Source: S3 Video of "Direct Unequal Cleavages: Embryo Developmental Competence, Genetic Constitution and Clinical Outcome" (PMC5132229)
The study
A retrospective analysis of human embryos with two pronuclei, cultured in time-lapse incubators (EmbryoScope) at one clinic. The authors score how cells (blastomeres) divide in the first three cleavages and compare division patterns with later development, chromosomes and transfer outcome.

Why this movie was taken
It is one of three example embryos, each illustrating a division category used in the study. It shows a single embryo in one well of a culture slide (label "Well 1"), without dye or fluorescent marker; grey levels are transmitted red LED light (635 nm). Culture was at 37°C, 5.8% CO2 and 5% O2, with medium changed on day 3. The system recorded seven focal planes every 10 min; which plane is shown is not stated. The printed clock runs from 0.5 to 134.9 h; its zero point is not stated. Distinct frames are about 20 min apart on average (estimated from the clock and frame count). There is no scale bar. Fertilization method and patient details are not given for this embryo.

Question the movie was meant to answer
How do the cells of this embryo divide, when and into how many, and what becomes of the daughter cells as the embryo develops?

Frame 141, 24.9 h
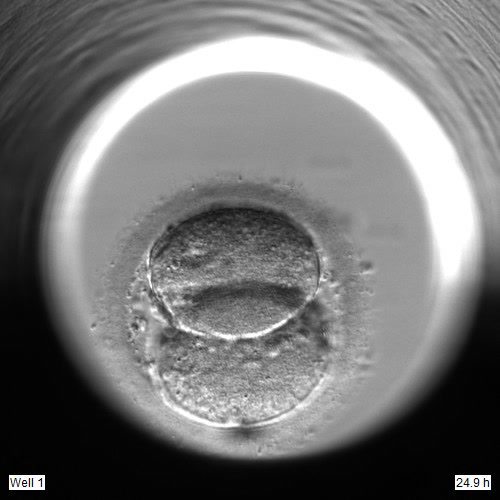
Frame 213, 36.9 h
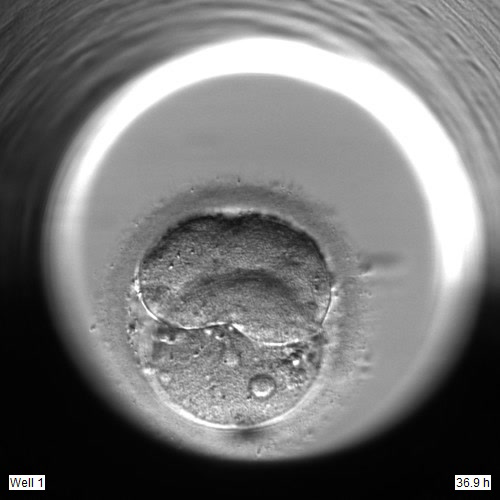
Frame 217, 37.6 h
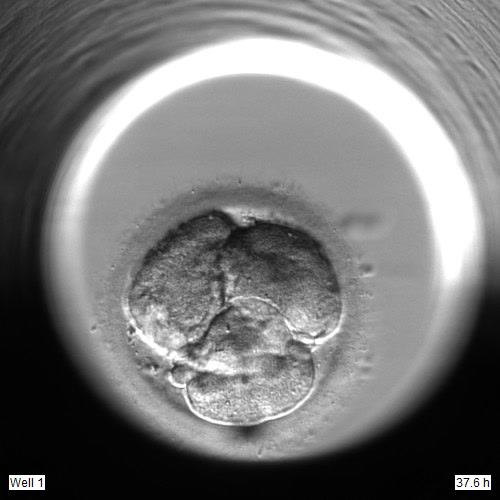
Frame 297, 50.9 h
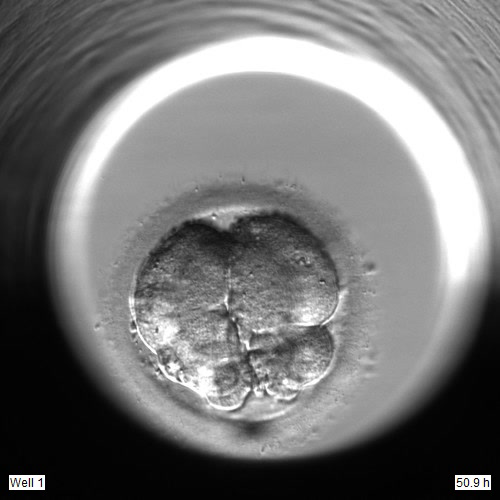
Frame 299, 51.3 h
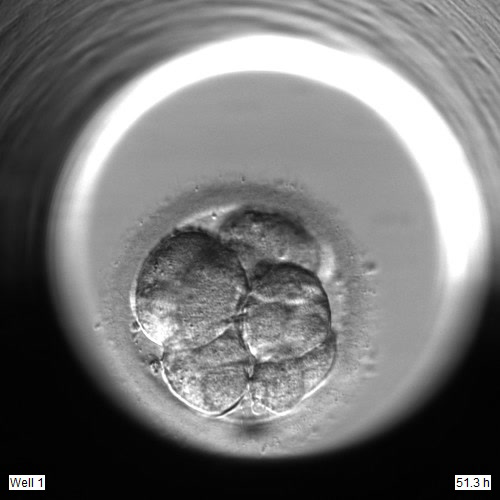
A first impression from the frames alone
The first-cleavage axis roughly matches the later axis from candidate inner cell mass to excluded cells. Seen: the two first daughters lie at opposite sides of the zona. The one that divides first (36.9-37.3 h) occupies the side where the candidate inner cell mass is attached from 116.0 h. The later one occupies the side where granular cells are excluded from 88.4 h. Particles on the outer zona keep nearly the same position, so the shell did not visibly rotate. Inference: early lineage territory may have carried through to the blastocyst, with the earlier-dividing cell's descendants favoured for the inner cell mass. Established knowledge: other human lineage tracing reports unequal contributions of the first two blastomeres. Cells could have rearranged or turned inside the zona during 85-105 h, and one embryo could match by chance.

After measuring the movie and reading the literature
Early cell axis loosely matches later embryo axis
In one human embryo the cell that divided first lay on the side where the inner cell mass later hung, and some cells left out of the embryo lay on the other side where a faulty division had happened, but no cell could be followed into the inner cell mass, so the match may be chance.

The test that would settle this claim, following cells of each two-cell blastomere into the inner cell mass, cannot be run: cell borders vanish at compaction in this single focal plane, and no cell was followed that far. What follows is one embryo's geometry.

The upper of the first two cells furrows at 36.9 h, one or two recorded frames before the lower. Days later the candidate inner cell mass hangs from the upper side and granular excluded cells fill the lower side. By eye the candidate lies 4-22 degrees from the two-cell axis, and the excluded cells lie 20-42 degrees off the lower pole in the morula and on it in the blastocyst. An automatic texture measure put the mass on the upper side in 5 of 6 frames and missed in one. The side is therefore seen; the exact angle is not secure.

Several measurements weigh against carrying lineage through. The order reverses at the third cleavage, with the lower lineage first at 50.6 h. A cavity first opens at the top at about 106-109 h with the visible cluster low or central. The overlapping cells imply an axis tilted perhaps 40-60 degrees out of the plane (inference). Only one of three zona particles could be tracked. Optical flow, which recovered imposed turns, finds no large in-plane rotation, but turning in depth is untested. Some lower cells join the compacted mass.

The lower pole has an ordinary explanation. The source caption names this a direct unequal third cleavage giving nine cells, with daughters partly extruded at 6 o'clock. The upper pair gives two cells each, which leaves five for the lower pair (inference). One lower-right cell can be followed to an excluded granular cell. The excluded pole is probably where the faulty division occurred; why its cells were left out is untested.

The inner cell mass at the other pole needs no more than chance: a match this close arises about 12% of the time in the plane. Of the other movies, one is testable, and there excluded cells and inner cell mass are neighbours.

The nearest opened paper cites lineage tracing in which the first-dividing human blastomere makes more epiblast and keeps dividing first; here that lead is lost. Mouse tracing finds the axis orthogonal to the two-cell border in about a fifth of embryos. The source reports exclusion but, in the passages, figures and table opened, no axis. I score this as one weak case of a known kind.

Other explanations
Early-dividing lineage favoured for the ICM (first reader). For: upper-side position (5 of 6 frames automatic, 5 of 5 by eye); upper-right branch divides by 459 at the fourth cleavage, before the lower-left cell at about 489; published human work. Against: 0 cells followed into the ICM; order reversed at third cleavage; cavity first opens on that side; tilt. 20-25%.
Chance placement of the ICM. For: n = 1, post hoc axis, about 12% in-plane, S2 lacks the opposition. Against: nothing decisive. About 45%.
Steric: excluded cells occupy one pole, so the ICM forms elsewhere. For: in the late blastocyst the cavity lies between them. Against: neighbours in S2. About 30%.
Artefact (well drift, zona turning, repeated frames). Against: drift up to about 22 px is a shift, no near-duplicates in the kept frames, one stable zona marker. Under 5%.

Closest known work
Nearest opened: PMC11151110 (passages). It cites Junyent et al. 2024 (Cell; not found in the searchable set, not opened) that progeny of the first two-cell blastomere to divide make more epiblast and tend to divide first again at the 4- and 8-cell stages, and Piotrowska 2001 for the mouse embryonic pole. Same: first-dividing cell on the ICM side. Differs: lineage traced there, only position here; the four-cell order here is the reverse.
PMC7571684 (opened, passages): human EmbryoScope with refractile bodies; cells dividing early at the fourth division more often reach the ICM. Agrees only loosely.
PMC5081708 (opened, passages): human time-lapse; descendants of sister cells form clusters, which fits cells keeping their side.
PMC5747100 (opened, passages): mouse tracing; orthogonal about 21%, deviant 21%, random 58%, against reading an axis from position.
PMC4816511 (seen in search only): ovine.
PMC5132229 (source): exclusion of DUC daughters.
Left as new: only that, in 1 embryo, the faulty division fell in the later-dividing lineage and the excluded cells stayed on that side.

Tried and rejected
Two-marker zona angle: 2 of 3 markers lost. Large in-plane turning: none found, control passes. Drift and repeated frames as cause: rejected. Following cells through compaction at about 515-545: borders vanish, abandoned. Automatic ICM angle: fails in 1 of 6 main frames and wanders in S2, so used only for side. S2 as a replicate: rejected.

